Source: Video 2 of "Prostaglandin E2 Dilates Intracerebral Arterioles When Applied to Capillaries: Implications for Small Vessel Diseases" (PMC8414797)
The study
The authors apply PGE2 to different parts of the mouse brain microcirculation, in isolated vessel preparations and in living animals, and measure vessel diameter and blood flow.

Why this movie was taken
It is part of the in vivo tests. The cortex of an anaesthetised mouse (apparently a wild-type C57BL/6J adult) is imaged by two-photon microscopy through a cranial window, at the junction between a penetrating arteriole and the transitional segment, the first branch leading to the capillaries. A micropipette ejects 1 µM PGE2 briefly (about 200–300 ms) onto a downstream capillary. Magenta is most likely FITC-dextran in the blood plasma, so it shows the vessel interior; unlabelled red cells appear dark. Single panel; a label marks the arteriole. The printed clock runs from -7.5 to 12.5 s (25 frames, about 0.8 s apart); 0 s is presumably the ejection, but this is not stated. Scale bar 5 µm.

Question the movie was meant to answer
Does the width of the arteriole or the transitional segment change after PGE2 is applied to a downstream capillary, and if so when, where and in which direction?

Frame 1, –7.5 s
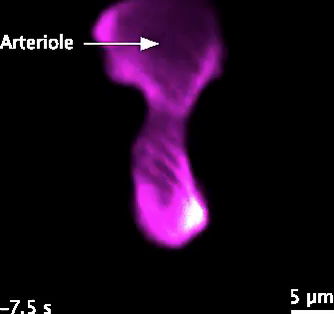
A penetrating arteriole is feeding blood into its first branch, the transitional segment, which leads on to the capillaries. Smooth muscle around the arteriole and contractile pericytes around the branch set the width of the lumen, and with it how much blood the capillaries receive. These mural cells are unlabelled, so their tone has to be read from the edges of the dextran-filled plasma.

In other work, capillary endothelium and pericytes can pass electrical signals upstream to relax these cells, while PGE2 can dilate or constrict depending on the receptor engaged. Ejecting it onto a downstream capillary tests whether a capillary stimulus reaches this junction, although spread of PGE2 to the junction itself must be kept in mind.

At –7.5 s, presumably before ejection, the vessel is at resting tone and perfused. The branch leaves the wide arteriole through a neck less than a third as wide, then broadens. The neck is probably held narrow by contractile cells, possibly a precapillary sphincter, though one frame cannot separate active tone from fixed anatomy. Dark oblique streaks beyond it are probably red cells passing during the scan. Bright plasma lines the arteriole's margins around a dimmer core, as expected if red cells crowd the centre. The neck and the segment beyond it are the baseline widths to follow.

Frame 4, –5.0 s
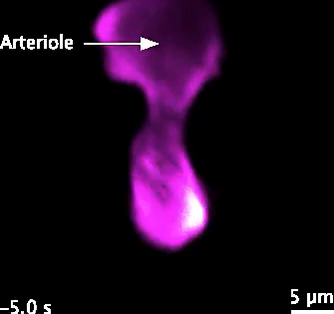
The junction is not fully at rest in these 2.5 s: the transitional segment's lumen looks about 7% wider by –5.0 s, while the arteriole and its mouth toward the branch look 2–4% narrower and the neck changes little. No PGE2 has presumably been given, so this is the background drift any later response must exceed. Mural cells could be changing tone slowly, since vasomotion in other cortical arterioles cycles over about 10 s. A slight settling of the tissue through the focal plane is at least as likely, because two parts of one junction move in opposite directions at once.

Blood keeps moving through the junction. The dark streaks beyond the neck rearrange in every frame while the sharp walls move only slightly, which supports reading them as passing red cells rather than fixed structure. They lie in a dim tongue that runs from the neck into the wider segment, with brighter plasma along its sides, so red cells probably leave the neck as a central stream. Their speed cannot be read, because cells are replaced between scans.

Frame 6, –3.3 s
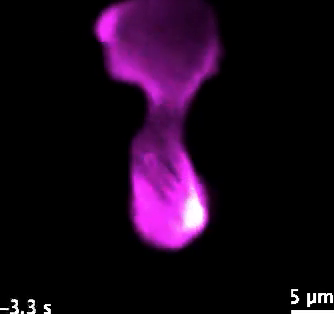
The junction is settling rather than perfectly still. The neck holds its width from –5.0 to –3.3 s, and the transitional segment now varies by only about 2–4% between frames, but the arteriole still looks slightly narrower, by about 4% since –7.5 s, and more so at its mouth toward the branch. If smooth muscle were tightening, this would be slow vasomotion. A small focal shift through a funnel-shaped mouth would look the same, so the walls give only a few seconds of usable baseline.

Red cells keep entering the branch. The dark streaks beyond the neck take a new pattern in each scan, yet stay within the same dim tongue, so the stream's path is stable while its cells are replaced. The far end of the segment, especially along one wall, stays brightest with dextran. Probably few red cells enter this pocket, because flow leaving a narrow neck into a wider lumen leaves plasma-rich zones beside the main stream. The vessel turning out of the focal plane could also contribute, so the rounded end need not be a blind end.

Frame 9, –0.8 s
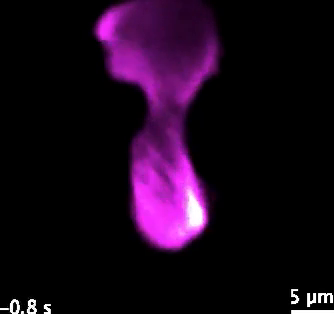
The mural cells show no clear change of tone in the last seconds before the presumed ejection: from –3.3 to –0.8 s the arteriole, neck and transitional segment hold their widths within about 4%. The steady stretch is short, because the arteriole was still narrowing slightly and the segment widening before it. A later change of only a few percent could therefore be continued drift or spontaneous vasomotion, and only a larger one would stand out.

Against the scale bar, the neck lumen is a little over 4 µm wide. Mouse red cells are about 6 µm across, so they probably fold or line up to pass. In other mouse cortex, precapillary sphincters at this position average about 3.4 µm and are often followed by a wider bulb (PMC6971292), which this shape resembles. Because resistance rises steeply as a lumen narrows, even a small relaxation here should let through much more blood.

Red-cell supply fluctuates while the walls stay nearly still. At –1.7 s the dim stream spreads almost to one wall, then brighter plasma breaks into it by –0.8 s, so its path is less fixed than I said. Plasma also broadens along one shoulder of the arteriole without moving the wall, probably by shifting red cells.

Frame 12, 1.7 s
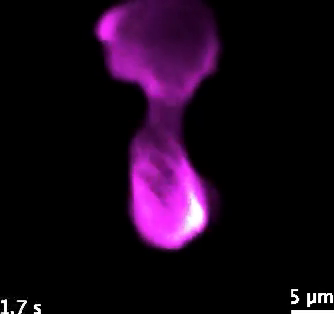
PGE2 has now been delivered, and the mural cells have shown no clear response. The movie marks the pressure ejection between –0.8 and 0.8 s, confirming 0 s as the stimulus. The arteriole keeps its width. The transitional segment looks about 3–5% wider from the ejection frame onward and the neck slightly slimmer by 1.7 s, both small beside the earlier drift.

The segment's step appears in the very frame of the pulse, too soon for calcium to fall and myosin to be dephosphorylated. The puff more probably nudged the tissue. A faint dextran haze beside the segment's far wall also strengthens from 0 s, as expected if a neighbouring lumen is moving toward the focal plane. A silent 1.7 s does not mean the signal failed to arrive: in other work, electrical signals travel along capillary endothelium within a second or so, but relaxation takes longer. Diffusing PGE2 would also need time.

Red cells keep passing: the segment is briefly richer in plasma at 0.8 s, then dark streaks return, a swing like those before ejection.

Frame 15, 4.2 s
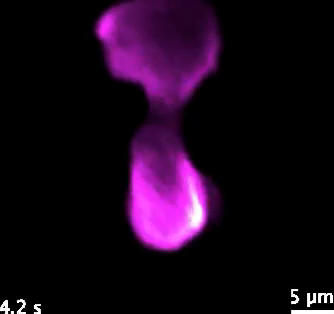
The neck looks narrower 4.2 s after the pulse, by roughly 15% of its pre-ejection width, mostly because one wall moves inward. The arteriole holds its width. Contractile cells at the neck could be tightening, but the neck also loses almost half its dextran signal between 1.7 and 4.2 s, so a slight focus shift away from its widest plane would look similar. The transitional segment is at most a few percent wider, peaking at 3.3 s as the haze beside it does, so its mural cells still show no separable response.

The blood entering the branch changes as well. From 3.3 s the neck and the first part of the segment lose dextran signal across nearly their whole width, and by 4.2 s the separate dark streaks have merged into a smoother, dim tongue. More red cells may be crowding in, or passing fast enough to blur within a scan. Faster flow could mean that vessels downstream have begun to relax, lowering resistance before the junction itself widens, but that is a guess. Similar swings in red-cell supply occurred before ejection, so the change must persist to count as a response.

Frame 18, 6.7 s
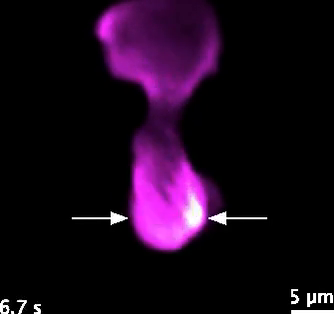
The transitional segment has not yet responded: its mural cells let go of the few percent gained since the pulse, and its lumen is back within about 3% of its pre-ejection width by 5.8–6.7 s. The near wall moves slightly inward while the opposite wall holds. The haze beside the far wall fades and returns over the same seconds, so a small focal movement explains the swing as well as a change of tone does, and I would not call it constriction. In other work, PGE2 constricts cortical arterioles through EP1 and EP3 receptors (PMC12017770), but nothing here requires it. Paired arrows from 5.8 s show that the authors look here for a response; they do not prove one. The arteriole keeps its width, and the neck stays about as slim as at 4.2 s.

Separate red-cell streaks return by 5.8 s and the stream briefly reaches deep into the segment, before plasma refills its far end. The merged tongue at 4.2 s was therefore transient, which weakens my guess of sustained faster flow, although the neck stays poor in dextran.

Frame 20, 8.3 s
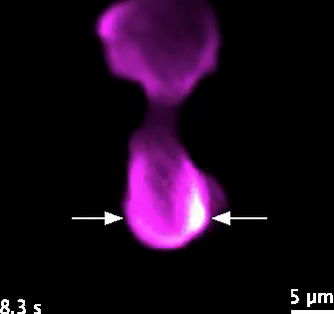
The transitional segment is now widening, so the mural cells around it are probably relaxing. Between 6.7 and 8.3 s its lumen widens by roughly 12% in two successive steps, to about 15% above its pre-ejection width and well beyond the earlier drift. Its opposite walls move apart, the near wall more, which sideways displacement alone would not produce.

The widening is local: the arteriole keeps its width, and the neck, already slimmer than before ejection, only shifts slightly sideways. A delay of nearly 7 s leaves time for a signal from the stimulated capillary to travel upstream and lower mural-cell calcium, but also for PGE2 to diffuse here. In other work, EP2 or EP4 receptors relax mural cells through cAMP, though no pathway is tested in this movie. A focus change is a serious alternative, because the haze beside the far wall more than doubles in the same two frames, as if a neighbouring lumen were rising into the plane. Passive distension is also possible, so the widening needs to persist.

The dim red-cell stream now reaches almost to the segment's far end. Deeper entry would fit stronger inflow, but similar swings occurred earlier.

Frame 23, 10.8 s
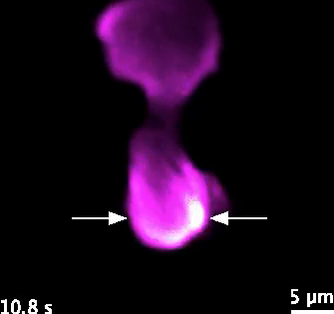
The transitional segment stays dilated, so its mural cells have probably regained little tone. At the arrows the lumen dips at 9.2 s, recovers at 10.0 s and is about 4% narrower at 10.8 s than at 8.3 s. That gives back only about a third of the widening and leaves the segment roughly 10% above its pre-ejection width. Both walls have moved slightly inward, the near wall more. The widest point so far was about 8.3 s, but the dilation outlasts it by at least 2.5 s.

A response outlasting a pulse of under half a second would suit relaxation through a slow second messenger such as cAMP, or PGE2 lingering in the tissue. A focus shift still competes: up to 10.0 s the haze beside the far wall rises, dips and rises again in step with the segment's width. At 10.8 s the haze grows further while the segment narrows, so focus may not explain everything. The arteriole holds its width, and the neck widens briefly at 10.0 s, then slims again.

A distinct red-cell streak crosses the segment at 9.2 s and fades, then plasma refills the far half by 10.8 s. The deep red-cell entry at 8.3 s was thus transient and gives little support for lasting stronger inflow.

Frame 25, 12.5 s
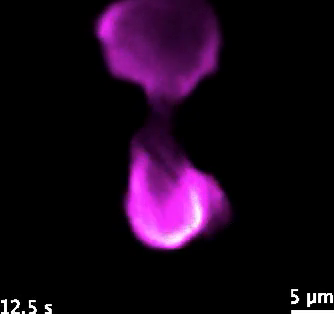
The transitional segment's lumen remains wider than before the pulse to the end of the movie, so relaxation of its mural cells, if that is the cause, has not reversed. It stays roughly 10% above its pre-ejection width, with the near wall slipping slightly outward at the end and the far wall blurring into the neighbouring lumen. That lumen, the haze of earlier notes, brightens and joins the segment, probably as a turn or side branch enters the focal plane, so I would not count it as widening.

The neck looks narrower by about a quarter since 10.8 s, as one wall moves inward, and is some 30–40% slimmer than before ejection. Contractile cells there may be tightening, but the neck also keeps losing dextran signal, and a focus shift would explain both this and the brighter side lumen. Oblique red-cell streaks still leave the neck, so it remains open.

Overall, the arteriole keeps its width after the pulse, while the segment widens from about 7.5 s, peaks near 8.3 s and stays partly dilated. The authors' arrows, gone at 12.5 s, bracket that period. One trial with drifting focus cannot separate conducted relaxation, PGE2 spread or vasomotion.

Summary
Smooth muscle and pericytes set how much blood a penetrating arteriole passes into its transitional segment, and a narrow neck at the branch, just over 4 µm wide, probably contributes most of the local resistance. Its shape, a constriction followed by a wider lumen, resembles the precapillary sphincter and bulb described in mouse cortex (PMC6971292). Before ejection the junction already drifts: the segment widens by about 7% and the arteriole narrows by about 5%, mostly before –2.5 s. PGE2 is ejected near 0 s. The segment gains only a few percent up to 4.2 s and loses most of that by 6.7 s. It then widens by roughly 12%, peaking near 8.3 s at about 15% above its pre-ejection width, and stays about 10% wider to the end. This probably reflects mural-cell relaxation. The arteriole shows no clear change after the pulse. The neck slims gradually, by about 15% at 4.2 s and 30–40% at 12.5 s, while losing dextran signal. A side lumen brightens from the moment of ejection, so focal drift may explain part of these changes.

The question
The movie answers this partly. The transitional segment widens after PGE2, mainly between 6.7 and 8.3 s, where the arrows point, and remains partly dilated at 12.5 s. The frame at 8.3 s shows the peak against –3.3 and 6.7 s. The arteriole does not visibly widen, and the neck looks narrower. The widening exceeds the pre-ejection drift, but up to 10.0 s it rises and falls in step with the side lumen's brightness, so the share due to true dilation is uncertain. One trial, without a vehicle puff, cannot show that PGE2 caused it, or whether a signal was conducted or PGE2 spread. In the authors' isolated preparation (Supplementary Movie 1), PGE2 held on capillaries for about 17 s began to widen the arteriole within a second or two, so the delay of about 7 s here is comparatively long.

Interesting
1. The neck narrows while the segment beyond it widens and stays wider. Mural cells in the two places could respond differently, perhaps with a precapillary sphincter tightening. Confidence is low, because the neck also dims and the side lumen brightens, as a focus shift would produce. Volumetric imaging of labelled mural cells and their calcium, with vehicle controls, would separate contraction from focal drift.

2. Red cells form a central stream beyond the neck, leaving plasma-rich margins and a bright far pocket. The neck may skew how red cells divide among downstream branches. I am fairly confident of the plasma-rich zones, less of their cause. Fast line scans and red-cell counts in each branch would test this.

3. The stream dims and smooths at 3.3–4.2 s, before the segment widens. Downstream resistance might fall first, raising flow before local relaxation. Confidence is low, because similar swings occurred before ejection and the neck dims steadily throughout. Repeated trials measuring red-cell speed alongside capillary and segment diameters, with vehicle puffs, could establish the order.

